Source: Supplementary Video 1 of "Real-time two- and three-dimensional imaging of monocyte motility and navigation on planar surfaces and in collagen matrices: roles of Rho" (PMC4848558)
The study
The authors film primary monocytes from human blood on flat surfaces and in collagen gels, with and without drugs that block Rho, ROCK or nonmuscle myosin II, to test what this pathway does in motility and chemotaxis.

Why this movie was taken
It shows the 2D chemotaxis assay made specific to monocytes by labelling. No inhibitor is mentioned. The cells are on the uncoated plastic floor of a chamber slide, in a gradient of the chemoattractant fMLP. Green is Alexa Fluor 488-conjugated anti-CD14 antibody, which labels monocytes; other cells are not labelled. Single panel, time-lapse epi-fluorescence through a 10x objective. The field is 400 x 600 µm (about 1 µm per pixel). The movie covers 4 h in about 60 frames, so about 4 min per frame. There is no clock or scale bar, and the side of the fMLP source is not marked.

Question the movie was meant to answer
How do the labelled cells behave over time in the gradient, in position, direction and shape?

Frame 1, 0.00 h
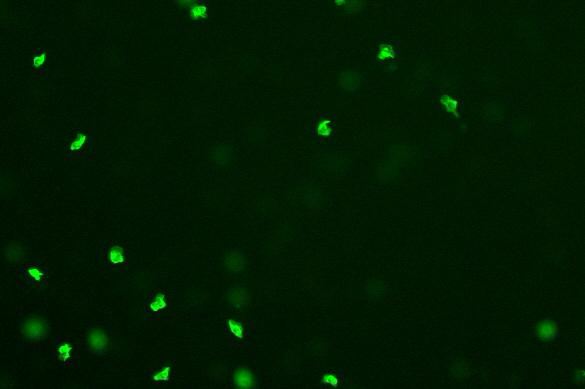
Human blood monocytes crawl here on uncoated plastic, picked out by antibody against CD14, a lipid-anchored surface co-receptor for bacterial lipopolysaccharide, so the signal outlines cell surface rather than cytoskeleton. Unlabelled leukocytes may be present but cannot be seen. The gradient is of fMLP, a bacterial-type formyl peptide. From other work, leukocytes sense it through Gi-coupled formyl peptide receptors: stronger signalling on the up-gradient side favours Rac-driven actin protrusion there, while Rho, ROCK and myosin II contract and retract the rear. With no inhibitor mentioned, this movie should show the baseline behaviour: whether cells share a direction, and how shape accompanies movement.

At the start, about a dozen monocytes already seem attached and active, since they lie in sharp focus with angular, lobed or elongated outlines, some 15–20 µm long, rather than the smooth spheres of resting cells. One has a narrow tapering extension that could be a tail, though a still frame cannot tell front from rear. Their long axes point in different directions, so no common polarity is evident. The soft, round discs are probably labelled cells outside the focal plane; defocus alone would round their outlines, so whether they are attached or crawling cannot be told. Migration cannot yet be judged.

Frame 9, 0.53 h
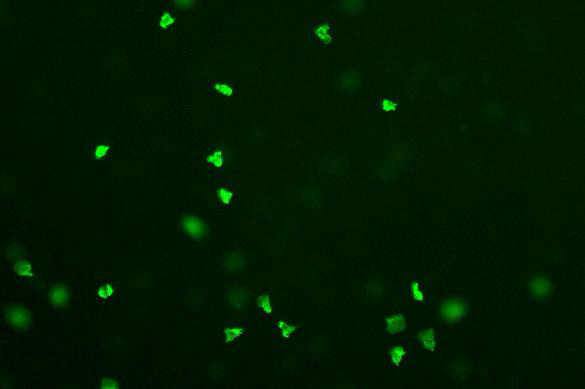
The monocytes now migrate with a shared bias. About three-quarters of their 4-minute steps point away from the crowded side of the field toward the opposite long edge, and others enter behind them, so the fMLP source probably lies ahead. Several cover 100–160 µm in about half an hour, roughly 3–5 µm/min, but the paths wander: some veer sideways, and one hovers near the leading edge of the field.

Movement goes with constant remodelling. One cell spreads into ruffled lobes, forks, then compacts to a teardrop; another narrows to a dumbbell; two round up briefly in focus, then become lobed again. This suggests repeated protrusion and contraction, probably Rac-driven actin and Rho–myosin, rather than one stable front.

Some of the brighter soft discs advance equally fast while fainter ones stay put. The moving ones may be monocytes crawling on the chamber ceiling, though local flow is not excluded; the stationary discs argue against stage drift.

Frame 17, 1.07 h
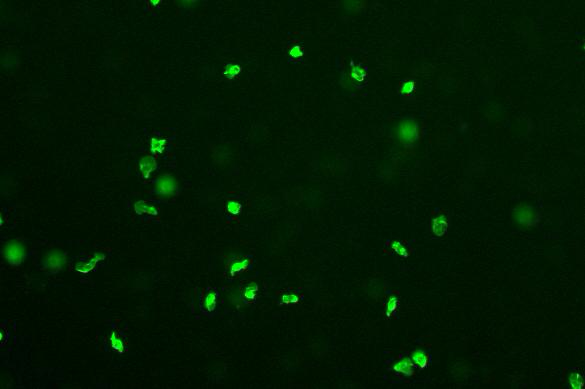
The monocytes keep advancing, but as biased wanderers rather than cells locked onto one heading. New cells enter from the crowded side, and one from the rear group moves about 125 µm forward in roughly half an hour, still near 4 µm/min. Farther ahead, progress falters: one cell hovers, another appears to turn back, and a third reverses while drawing out a thin process on the side it is leaving, which then shortens. That process is probably an adherent tail that Rho–myosin contraction is pulling free. Stalling could reflect a shallower effective gradient, receptor desensitization or random turning; these frames cannot separate them.

Shape changes remain tied to movement, with cells passing between compact, fan-tailed and dumbbell forms. Two meet, then separate without lasting adhesion.

The soft discs now look more like crawling cells than drifting ones: one advances about 180 µm while another veers sideways and turns back, making uniform flow unlikely.

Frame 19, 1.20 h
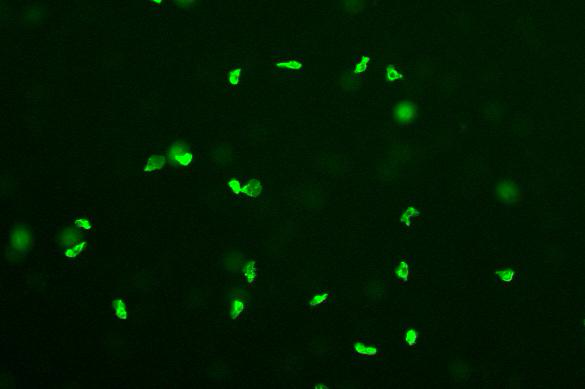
The monocytes still climb as a population while individuals make large detours, so the cue biases their turning rather than fixing a heading. Over 8 minutes, several cells on the rear side advance about 35 µm, near 4–5 µm/min, and a new one enters there. By contrast, one mid-field cell runs sideways and backward by about 85 µm, so earlier half-hour speeds understated bursts near 10 µm/min.

One apparent fast climber reaches a compact cell and moves on beside it. Its front opens into a broad, dim fan while a narrow tail still meets the neighbour, as expected if Rac-driven actin spreads the front into a thin sheet and myosin contraction lags at an adherent rear. The dimness probably reflects cell thinness, not CD14 loss. Another pair touches, then parts by nearly 50 µm, so contact need not bind them.

Near the leading edge, cells mostly hover and reshape; one becomes a spindle. The brighter soft discs also advance while faint ones stay put, again arguing against stage drift.

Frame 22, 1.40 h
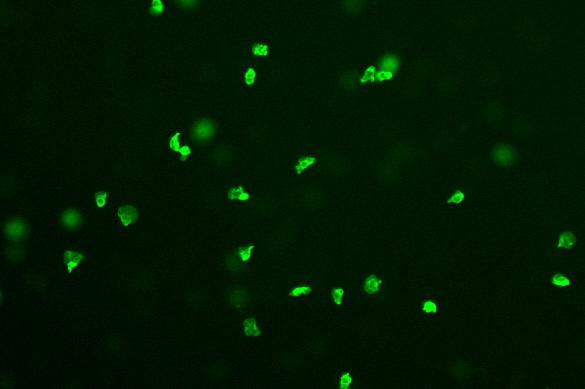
The monocytes still move toward the presumed fMLP side, though steadiness differs between neighbours. One on the rear side climbs about 50 µm in 12 minutes while drifting sideways; another heads mostly across the gradient at about 4 µm/min, and one near the rear edge appears to drop back.

The fan-shaped cell and its compact neighbour first shift together by about 45 µm, roughly toward the fan and partly down-gradient. They then separate, and both advance, one at about 10 µm/min. The fan's owner was perhaps towing its neighbour by a transient adhesion, though chance co-movement is possible. A second pair stays touching or overlapping as it edges forward, so contacts can last several minutes.

Polarity is now clearer: two cells have broad, dim fans facing forward and narrow, bright ends behind, consistent with thin Rac-driven fronts and myosin-contracted rears. One was a dumbbell 8 minutes earlier, so this polarity forms quickly.

Ahead, cells mainly hover, and the former spindle compacts. Brighter soft discs still advance 35–50 µm.

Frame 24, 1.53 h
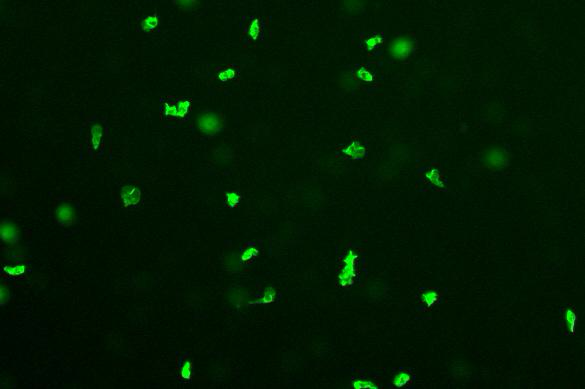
The monocytes keep their forward bias, but polarity lasts only minutes in many cells. Of the two with forward-facing fans, one climbs about 20 µm in 8 minutes while the other turns and runs about 60 µm sideways, so a forward fan does not commit a cell to that heading. One neighbour surges about 50 µm in 4 minutes, then slows with a dim front and narrow rear; another cell drops back about 40 µm.

Retraction also lags. One cell moves obliquely forward, leaving a thin, roughly 20 µm tail reaching almost to where its body lay 4 minutes earlier. Its rear is probably still adherent, with myosin-driven detachment yet to finish.

Contacts vary too. The touching pair near the leading edge parts as one cell narrows and climbs away, while a second pair climbs about 35 µm together. Behind them, what appear to be three cells converge from different sides into a cluster about 40 µm long. Attraction by secreted signals such as LTB4 is possible, but chance collision followed by brief adhesion would look the same.

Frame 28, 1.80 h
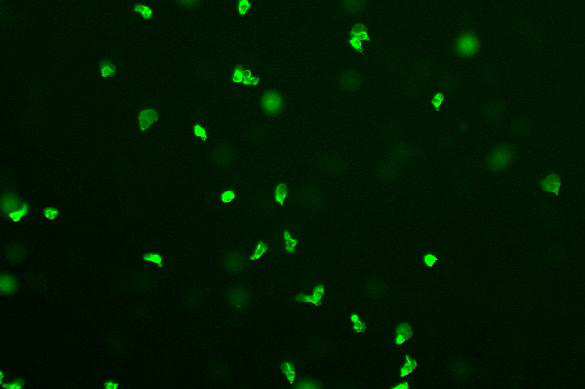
The monocytes keep climbing, but individuals differ in how long they keep one heading. The fan-fronted cell on the flank gains about 80 µm in 16 minutes with its broad, dim front recurring and mostly leading, so polarity can outlast the few minutes I suggested. Another runs about 40 µm sideways, then turns and climbs obliquely at about 9 µm/min. A compact mid-field cell hovers throughout, so stalling is not confined to the leading edge.

The three-cell cluster breaks up within 4 minutes. Two cells stay joined for another 8, then one surges nearly 50 µm ahead, broad front first, with its tapered rear toward its partner, as if adhesion yielded to traction. The earlier adherent tail disappears within 4 minutes, leaving a compact body slightly farther back, consistent with myosin-driven retraction.

One soft disc vanishes as a sharp, lobed monocyte appears some 10 µm away. It probably dropped from the ceiling and attached. Two other discs travel sideways together, reopening the possibility of local flow.

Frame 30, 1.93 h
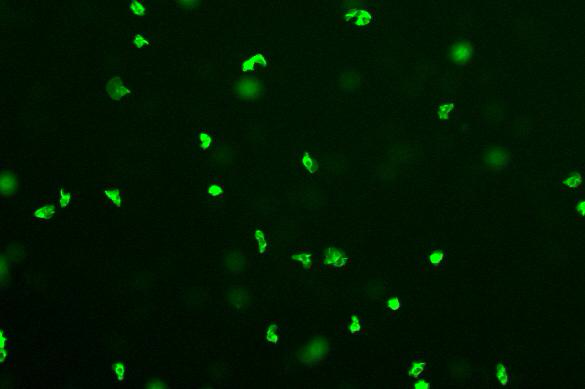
The monocytes keep climbing, but the newest evidence loosens the link between shape and heading. One flank cell advances obliquely about 75 µm in 8 minutes, near 10 µm/min. Midway, its dim lobe faces backward and its bright part leads, so I was too quick to treat a dim fan as the front: it may mark a thin rear or a failed protrusion. Another fan collapses into a compact body, then re-forms facing mostly across the gradient within 4 minutes, suggesting actin-driven spreading and retraction alternate quickly. A third fan cell rounds up yet still advances about 30 µm.

Persistence remains uneven. One mid-field cell narrows to a spindle while surging about 45 µm in 4 minutes, then slips back slightly; its neighbour hovers.

Two groups near the leading edge stay joined while climbing about 20 µm, so contact can accompany advance. Some soft discs move in different directions, one now elongated, which favours crawling over uniform flow.

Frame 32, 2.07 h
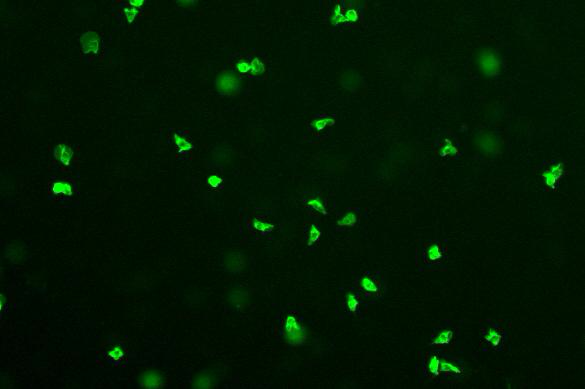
The monocytes keep climbing, but lasting reversals persist within the same gradient. One leading cell drops back about 38 µm in 8 minutes; midway it trails a narrow process on its up-gradient side, which is then gathered in, so its front–rear axis has probably flipped. A rear-side cell does the opposite: it edges forward as a teardrop with a thin tail behind it, which disappears within 4 minutes, consistent with myosin-driven retraction.

The fan-fronted flank cell gains only about 10 µm, then about 40 µm in 4 minutes with its broad, dim lobe leading. Another cell's forward fan collapses into a body lying across the gradient, with no further gain. A fan may therefore power a surge but does not guarantee one.

Contacts remain reversible. A pair at the leading edge parts by nearly 30 µm, then touches again. A large ruffled mid-field body, which was two monocytes in close contact, separates into its two members within the last 4 minutes.

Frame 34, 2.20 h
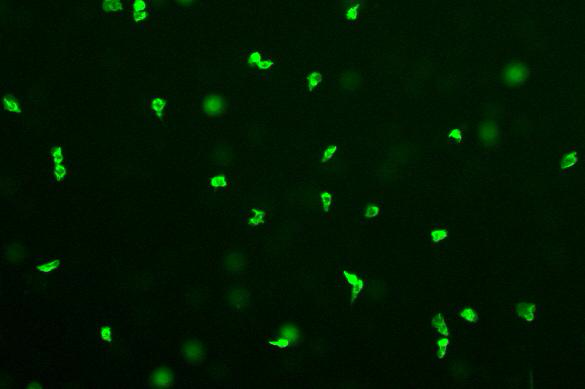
The monocytes continue their biased climb, and several now travel with a thin tail behind. One ahead of mid-field climbs about 45 µm in 8 minutes, first compacting, then spreading a broader front over a narrow rear. A second covers a similar distance from a triangular shape to a rounded body with a trailing tail, consistent with Rac-driven protrusion and slower myosin-driven rear release. Neighbours share no such heading: one moves mostly across the gradient, another hovers, and a third drops back about 20 µm, then flattens into a spindle lying across the gradient.

Contacts form as well as break. Two rear-side cells converge and touch while drawing out tapered ends on opposite sides, suggesting they pull in different directions. A pair nearer the leading edge stretches until a thin bridge joins it, then closes up again, so that adhesion bears some traction. On the far flank, a large angular body resolves into two cells; one then probably leaves the field.

A thin, straight, CD14-positive strand also comes into view at the rear edge and lengthens to about 20 µm. No cell is visible at its tip, so it could be a membrane process from a monocyte still outside the field, or a fibre.

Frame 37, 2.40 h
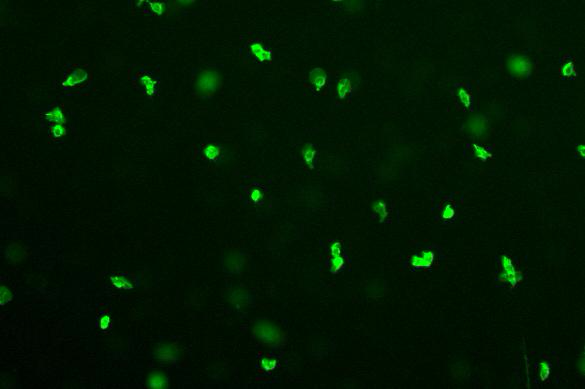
The monocytes keep their forward bias, and contact clearly need not stop a climb. One joined rear-side pair advances about 75 µm in 12 minutes, near 6 µm/min, changing outline but staying together. A flank pair gains about 40 µm, so partners can align their protrusion and traction. The rear pair with opposed tapers compacts within 4 minutes, then climbs nearly 30 µm, so those tapers may have been retracting tails rather than evidence of opposed pulling. Nearer the leading edge, though, one partner spreads a dim lobe and stretches the link into a thin bridge. The pair then closes up with little net gain, as expected if their pulls conflict.

Single cells still run off-axis. One crosses the gradient by about 90 µm, passing from fan to crescent to jagged spindle, so a heading can outlast its shape. Another moves sideways about 40 µm in 4 minutes, then slows. A mid-field climber forms a short tail and loses it within 4 minutes, consistent with myosin-driven retraction.

The rear-edge strand now reaches about 50 µm into the field, still straight. Its visible tip ends some 55 µm short of the nearest joined pair, so no link to that pair can be claimed.

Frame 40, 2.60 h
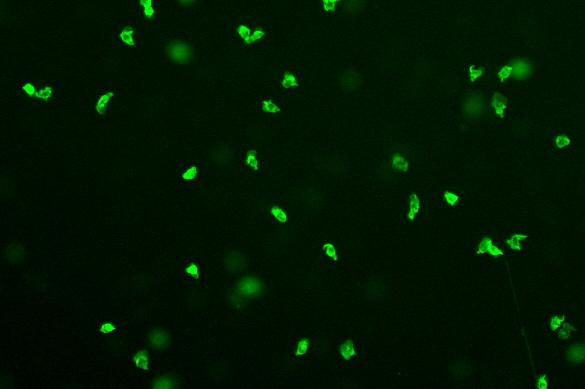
The monocytes keep climbing, and several pairs resolve into independent paths, so adhesion remains reversible. The rear pair that had advanced together separates within about 8 minutes: one cell narrows to a spindle, then runs obliquely forward at about 9 µm/min while its partner stays near the separation site. A second rear-side pair parts within 4 minutes, and one member climbs. The far flank pair stays joined, gaining about 30 µm as it turns side by side.

Advance can be inchworm-like. One leading cell stretches into a thin, roughly 35 µm crescent, its rear near the cell's former position, then shifts forward, consistent with Rac-driven extension preceding myosin-driven rear release. Another loses a sideways fan, points a narrow process obliquely forward, then climbs about 40 µm that way with a broad, dim front; here the new process predicts heading better than the fan. Elsewhere, one probably drops back about 35 µm.

Within 4 minutes the strand's visible length jumps from about 50 to 115 µm, now reaching the joined pair ahead, and by the end it runs about 125 µm from that pair to a monocyte entering at the rear. The newly seen stretch is dimmer, so the pair may have met the tip, or a faint part came into focus. In culture, human monocytes make membrane nanotubes suspended above the substrate [PMC7933571]; a snagged fibre would look similar here.

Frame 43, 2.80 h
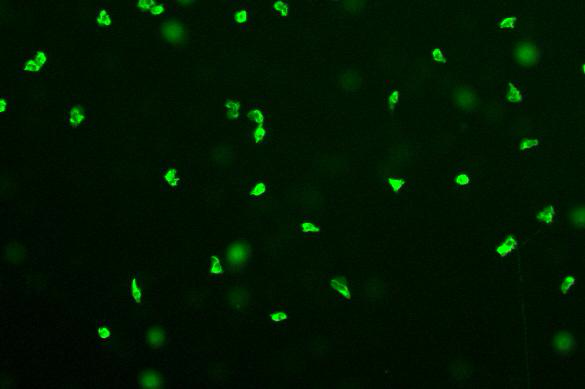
The monocytes keep climbing, and persistence again differs sharply between neighbours. One rear-side cell advances about 70 µm in 12 minutes, near 6 µm/min, ending as a spindle aligned with its path. Ahead, another climbs about 60 µm with its broader, dimmer end leading and a narrow rear. Its neighbour first slips back, then climbs about 25 µm, trailing a tail that shortens within 4 minutes, consistent with myosin-driven rear release. Others cross the gradient, hover or round up.

Encounters remain brief and can follow reversal: one mid-field cell drops back as another climbs, and they end up touching. Near the leading edge, two cells meet, then part by nearly 50 µm within 4 minutes as one surges ahead. One joined pair stretches, then closes and advances together.

The long strand now shows a second arm from the cluster toward a neighbouring cell and changes angle over time, so cells may be tugging it. That fits either a tether or a snagged fibre. The cell at its far end disappears, having either left the field or detached.

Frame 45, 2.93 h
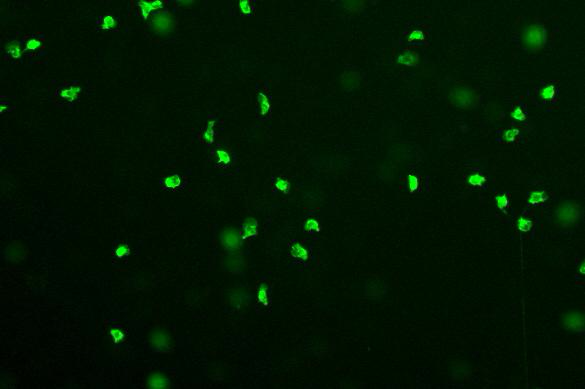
The monocytes keep climbing, most clearly in the rear half, where several advance and none is seen entering behind them, so the rear strip thins. One large cell runs obliquely forward about 55 µm in 8 minutes, near 7 µm/min. Another creeps, then surges nearly 40 µm in 4 minutes, ending with a broad, dim front and narrow tail, consistent with Rac-driven spreading and a rear still to be retracted by myosin.

Farther ahead, a touching pair and its neighbour disperse: one cell edges forward while two retreat, one probably by over 50 µm. The other retreating cell trails a thin process on its up-gradient side, again suggesting a flipped front–rear axis. Being up-gradient therefore still does not stop reversals.

The strand-bearing cluster splits. One partner extends a large, dim lobe, then climbs away with a short tail. The other advances with the strand's upper end while the lower part hardly shifts, so this cell is probably attached to it; tether or fibre remains undecided.

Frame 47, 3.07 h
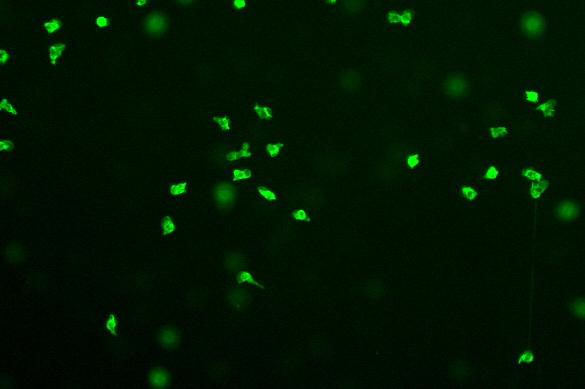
The monocytes keep their forward bias, and the long strand now looks more like a link between two cells. A monocyte enters at the rear with the strand reaching it, while the cell at the other end climbs about 35 µm in 8 minutes. The strand stays straight across roughly 160 µm, so it is probably under tension. The partner that vanished earlier may simply have left the field and returned. A CD14-bearing membrane tether fits, but so does a fibre held at both ends.

One rear-side cell shows a polarity sequence: it points a narrow process obliquely forward, its body shifts that way within 4 minutes, and a thin tail stretches back to its old position. This fits actin-driven extension ahead of a rear that is still anchored; whether the tail will release is not yet seen. Another compact cell flattens into a broad disc, then regains an angular outline while moving about 50 µm, mostly sideways.

Contact again accompanies advance: near the leading edge, two cells join, rotate from end-to-end to side-by-side and climb about 30 µm.

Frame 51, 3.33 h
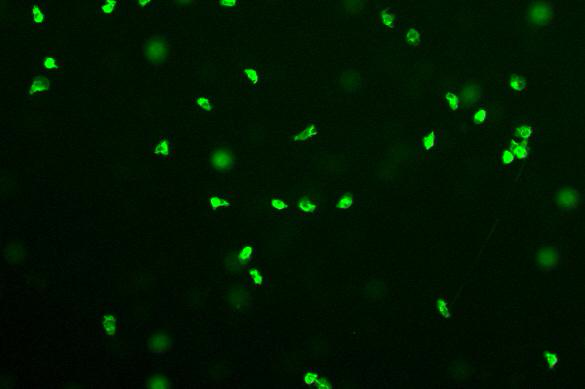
The monocytes keep their forward bias overall, but the mid-field group scatters, mainly sideways and down-gradient. One flank cell climbs about 80 µm in 16 minutes, including a 35 µm surge as it spreads. Nearby, a joined pair runs about 65 µm sideways and backward in 8 minutes, a dim lobe leading, then separates. A lobe can thus lead against the gradient, perhaps because local Rac–actin activity or contact overrides a weak cue.

The tailed cell does not release forward: its tail is taken up within 4 minutes as it drops back over 30 µm in 8 minutes, then it climbs again, so the tail may have anchored it or begun the reversal.

The strand swings as its rear cell travels about 100 µm at 6 µm/min, more across the gradient than up it. The span first lengthens to about 185 µm, then shortens to about 155 µm. Its middle fades from view, but the stretches beside the cell and beside the cluster stay in line, which still favours attachment at both ends; tether and fibre remain possible. It does not stop the cell.

New monocytes enter from behind, so the thinning rear strip was a temporary gap in arrivals.

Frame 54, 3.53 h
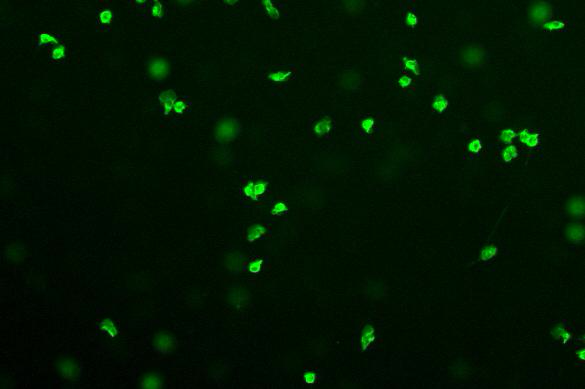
The monocytes still climb as a population, with neighbours splitting between runners and hoverers. One mid-field cell climbs about 80 µm in 12 minutes, near 7 µm/min, passing from a lobed body with a rear tail to a spindle, then a compact form. This fits Rac-driven extension with myosin-driven rear release, though the form changes while the heading holds. A rear flank cell merely bends into a crescent.

Contacts keep turning over. One rear cell breaks from a stationary partner and surges about 35 µm in 4 minutes. Mid-field, two cells overlap, then one probably switches to another neighbour. Near the leading edge, a pair stretches into a thin bridge, recloses and still gains about 20 µm.

The strand's rear cell advances about 70 µm, and the span to the cluster shortens from about 155 to 110 µm while the visible parts stay straight. Most of the loss is in the stretch just ahead of that cell, roughly 95 to 50 µm, with less beyond the faded middle. A faint piece up to about 20 µm long now also shows behind the cell. The cell is therefore probably travelling along the strand or gathering it in, rather than being joined to its end; a uniformly shortening elastic tether fits less well.

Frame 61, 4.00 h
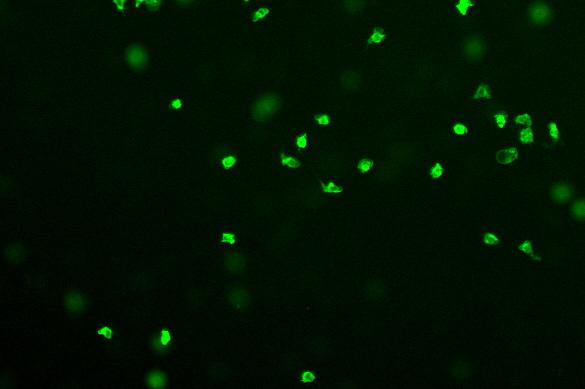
The monocytes end as they began, climbing as a population with very unequal persistence. The clearest runner advances about 185 µm obliquely forward in 28 minutes, near 6.6 µm/min, passing from lobed to compact, tailed, spindle and compact again, so its heading outlasts each cycle of probable Rac-driven extension and myosin-driven rear release. Two cells near the rear edge barely move. One cluster member also stays put while flattening into a broad oval about 25 µm long, perhaps because it spreads all round without a dominant front.

The strand's rear cell climbs about 125 µm and passes close beside the cluster instead of stopping there. The strand ahead of it shrinks to about 20 µm within 12 minutes; then, at 3.87–3.93 h, a faint, bent line of about 25 µm trails behind the cell. The cell thus seems to have gathered or climbed the strand and drawn a slack remnant past the cluster. A stuck fibre or a membrane tether could each do this.

A touching pair splits: one partner climbs away while the other stays compact. The shared bias supports fMLP chemotaxis, although dispersal from the initially crowded side could contribute, and no gradient-free control is shown.

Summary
CD14-labelled monocytes crawl on uncoated plastic by repeated protrusion and retraction, while presumed fMLP signalling biases their direction. From other work, Gi-coupled receptors favour Rac-driven actin protrusion at the front, and Rho–ROCK–myosin II retracts the rear; only the surface label is visible here.

At 0.00 h about a dozen attached, angular cells point in different directions. By 0.53 h they share a bias toward one long edge. Over the whole movie cells move at about 4 µm/min, with bursts near 10, but drift forward at only about 1.5 µm/min, so most movement is wandering. Cells keep entering from behind, so nearly twice as many are in focus by 2.20 h. Cells pass among fans, teardrops, spindles and compact forms within minutes, and trailing tails often disappear within 4 minutes. Pairs form, part or climb together throughout. Reversals persist (1.20, 2.07 and 2.93 h), and cells scatter around 3.33 h. At 4.00 h most lie in the up-gradient half, while some hover. The cue probably biases steering without fixing heading.

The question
The movie answers this partly. It shows clearly that position shifts: the population moves toward one long edge and about three-quarters of the sharp cells end in that half, while faint discs that stay exactly in place argue against drift. Direction is biased but uneven: about 70% of 4-minute steps and 66 of 78 longer tracks go forward, alongside sustained climbs (3.53–4.00 h, about 185 µm), sideways runs (2.40 h) and reversals (2.07, 2.93 h). Shape cycles rapidly; broad fronts and narrow rears often accompany advance (1.40, 2.80 h), but fans can also face backward or collapse (1.93, 2.07 h). Chemotaxis is likely, not proven: the source is unmarked, no gradient-free control is shown, and dispersal could contribute. The study's companion fMLP movie in collagen drifts toward the same side, which fits a shared layout but is not a control. Rho's role cannot be judged.

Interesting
First, a straight strand enters at the rear edge from about 2.07 h, reaches a cell pair by 2.47 h, and later runs up to about 185 µm from a cluster to a rear monocyte, its middle fading from view after 3.07 h. That cell then shortens the stretch ahead of it, passes the cluster and trails a bent remnant (3.87–3.93 h), as if gathering or climbing the strand. Human monocytes are known to make membrane nanotubes held above the substrate [PMC7933571], but a fibre would also fit, so confidence in a tether is low. Membrane and actin dyes, confocal imaging and laser cutting would distinguish them.

Second, monocyte contacts are reversible, yet some pairs climb together (2.40, 3.07 h). Brief adhesion may transmit traction or align polarity. I am confident of the contacts but unsure of the mechanism. Comparing encounter rates and durations with simulated random collisions, then blocking integrins or LTB4 signalling, would test it.

Third, heading and shape are partly uncoupled: the final runner holds course through several forms, while other cells reverse in the same gradient. Forward drift also falls from about 2 µm/min in the rear quarter to 0.7 in the leading quarter, although cells there still move at about 3 µm/min. Steering may outlast individual protrusions, and weaker bias up-gradient may reflect receptor desensitization or a shallower cue, or simply that the best climbers leave the field. I am fairly confident of the uncoupling, not its cause. Faster imaging of Rac and RhoA biosensors in measured fMLP gradients would test this.

